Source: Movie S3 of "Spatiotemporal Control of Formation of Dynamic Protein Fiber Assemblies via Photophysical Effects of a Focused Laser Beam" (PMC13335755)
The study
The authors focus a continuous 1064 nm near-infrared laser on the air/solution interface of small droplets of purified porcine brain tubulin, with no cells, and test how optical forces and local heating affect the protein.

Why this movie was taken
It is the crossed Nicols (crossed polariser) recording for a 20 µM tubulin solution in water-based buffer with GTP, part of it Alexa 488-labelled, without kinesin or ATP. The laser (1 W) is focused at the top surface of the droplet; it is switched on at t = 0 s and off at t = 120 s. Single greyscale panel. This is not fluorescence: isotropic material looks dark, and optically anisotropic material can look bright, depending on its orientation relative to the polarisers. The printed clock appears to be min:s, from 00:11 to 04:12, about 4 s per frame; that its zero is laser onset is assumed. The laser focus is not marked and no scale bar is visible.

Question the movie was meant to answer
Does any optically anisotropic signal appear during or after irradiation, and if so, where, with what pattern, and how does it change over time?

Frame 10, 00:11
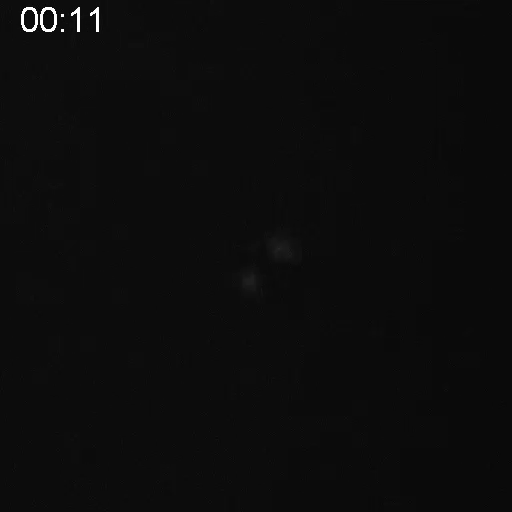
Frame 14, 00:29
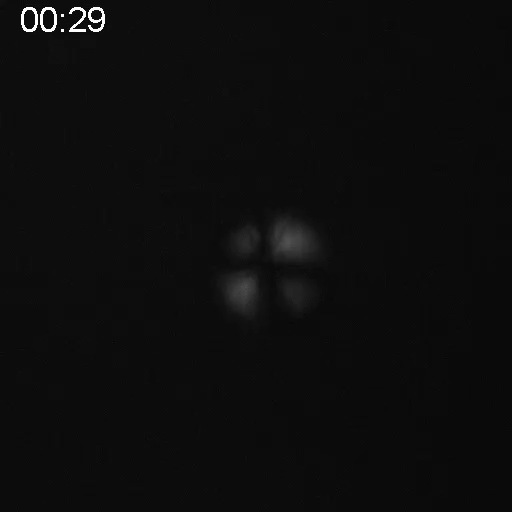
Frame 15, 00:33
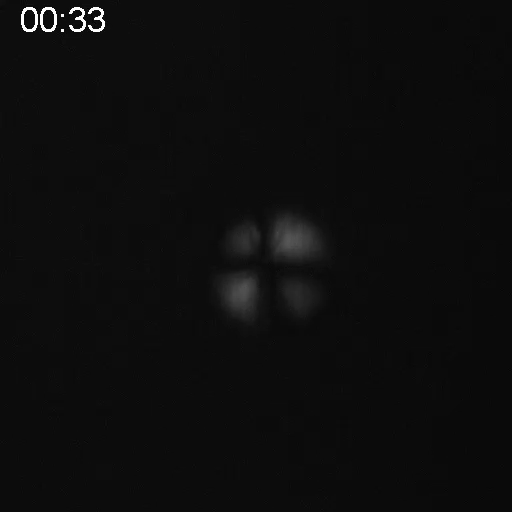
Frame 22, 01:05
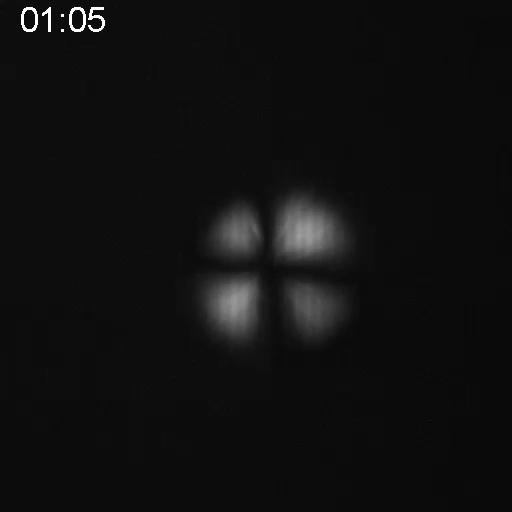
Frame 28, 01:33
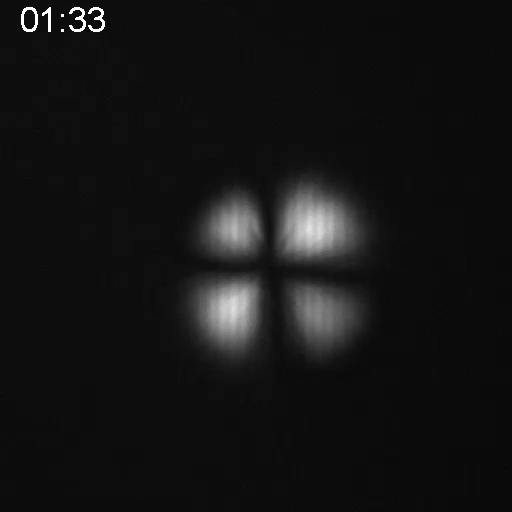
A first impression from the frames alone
Centred order is detectable within seconds, without a visible lag or a disordered birefringent stage. Seen: the field is dark at 00:01, patches appear at 00:06, four lobes at 00:15, and a clear Maltese cross at 00:29. No randomly oriented bright stage comes before the cross, and the order has a single centre from the start. Established: unseeded microtubule assembly usually has a nucleation lag, and denatured protein need not show a centred axis. Inference: optical crowding plus warming may collapse the lag, with inward flow, growth from one nucleus or the light gradient setting radial order at once. Strain in a rapidly formed aggregate is the main rival.

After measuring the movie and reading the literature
Laser-made microtubule disc is radial when first visible
In the one polarised-light movie of concentrated tubulin, the laser-made disc is already arranged like spokes when order is first detectable about 6 seconds after laser onset, but the movie is too slow and too insensitive to exclude a brief disordered start.

Tests that could not be run come first: no colchicine, GDP, unrelated-protein or 1 W buffer-only control is among the files or passages read, no second 20 uM polarised movie exists, and frames are 4.5 s apart. The cause, and the absence of a brief disordered start, are therefore untested.

What is seen, in 1 of 1 polarised movies at 20 uM: the field is dark at 00:01, two patches stand 6-7 grey levels above noise of 0.25 at 00:06, four lobes appear by 00:15 and a full cross by 00:29. The dark arms stay near baseline, so no bright random stage is visible. The two-lobed start is probably a small polariser bias, because the weak quadrants dip below baseline.

'No lag' is too strong. In a matched droplet, fluorescent tubulin has gathered at 00:01, one frame before birefringence. A thin disc would be invisible then whether ordered or not, since intensity follows retardance squared. At 00:06 the birefringent area is about as wide as the fluorescent disc (48 against 41 px), and transmission shows radial texture by 00:11. The speed also belongs to 1 W: the paper's power series shows later appearance at 0.5 and 0.3 W.

The likeliest cause is ordinary: supersaturated tubulin, warmed by ~20 K and gathered at the interface, polymerises quickly. Electron microscopy shows real microtubules, but also much irregular material, and it was done on finished aggregates made at a glass/liquid/air line. The early front moves roughly 30-50 um per minute (my arithmetic), which argues against elongation from one nucleus. Flow and denatured seeds remain possible contributors.

The dilute movie (0.2 uM, 1 of 1) differs: a dark disc appears by about 7 s and four-fold order becomes strong from about 105-110 s. A detection test weakened this contrast. Injected patterns down to 2% are recovered, but a weak signal of about 2% is already present from 20 s and depends on the chosen centre. Late strengthening is supported; an order-free stage is not.

The source already states that a fibre-like aggregate forms within seconds and is radial, though Figure 1c skips from 0 to 30 s. The nearest other paper opened, PMC7147791, shows Maltese-cross tubulin spherulites after ten minutes of heating. What remains new is a first-detection time in one droplet and an unproven concentration difference. The observation is real, mostly reported already, and of low to modest interest.

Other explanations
(1) Partly denatured core seeds radial microtubules (about 45% as a contributor; compatible with the best explanation). For: authors propose it; irregular material in TEM; dark central dot in S1. Against: at 00:06 the birefringent extent already matches the fluorescent disc.
(2) Strained or amyloid-like aggregate without microtubules makes the whole cross (about 10%). For: a cross shows symmetry, not identity; heated lysozyme forms spherulites (abstract only). Against: tubes in TEM, kinesin-driven motion. Untested: no colchicine, GDP or unrelated-protein control in the Results and Methods passages read.
(3) Surface dimple or thermal lens (about 3%). For: centred and quick. Against: grows for 2 min and persists after laser-off. Untested: no 1 W buffer-only polarised movie among the listed files.
(4) Convective flow sets the axis (about 30% as a contributor). For: weaker alignment in D2O. Against: less heating also slows growth, so the test does not isolate flow.
(5) A disordered stage shorter than one frame, or too thin to detect (about 35%). For: fluorescence precedes birefringence by one frame; intensity falls with retardance squared. Against: none direct.

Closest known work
Nearest opened besides the source: PMC7147791. Same: pure tubulin, heat and concentration, Maltese cross, radial microtubules; it reports that a temperature gradient is not needed. Differs: 180 uM, evaporating droplet, cross after ~10 min, no laser. Source PMC13335755 (opened) already reports formation within seconds and radial alignment. Left as new: only the measured first-detection time (~6 s) with dark arms in one droplet, and a tentative concentration difference. PMC6959270 (opened in part): TPX2-tubulin condensates make asters; needs a cofactor, no laser. Not opened, abstracts only: PMC4772699 (lysozyme spherulites with an amorphous core), PMC9392779 (insulin spherulites), PMC12569677 (optical trapping of apoferritin over tens of minutes).

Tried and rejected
Two nuclei at frame 9: rejected. Dating onset by extrapolation: rejected, fits disagree. Saturation, splices: none in the window. My earlier claim of an order-free ~100 s stage in S6: withdrawn after the detection-limit test showed a weak, centre-dependent signal from 20 s. TEM as proof of the early material: rejected because of geometry and preparation. A first script failed after frame 19 and was rerun; an automatic centre search failed. Searches found no closer infrared-laser tubulin paper.

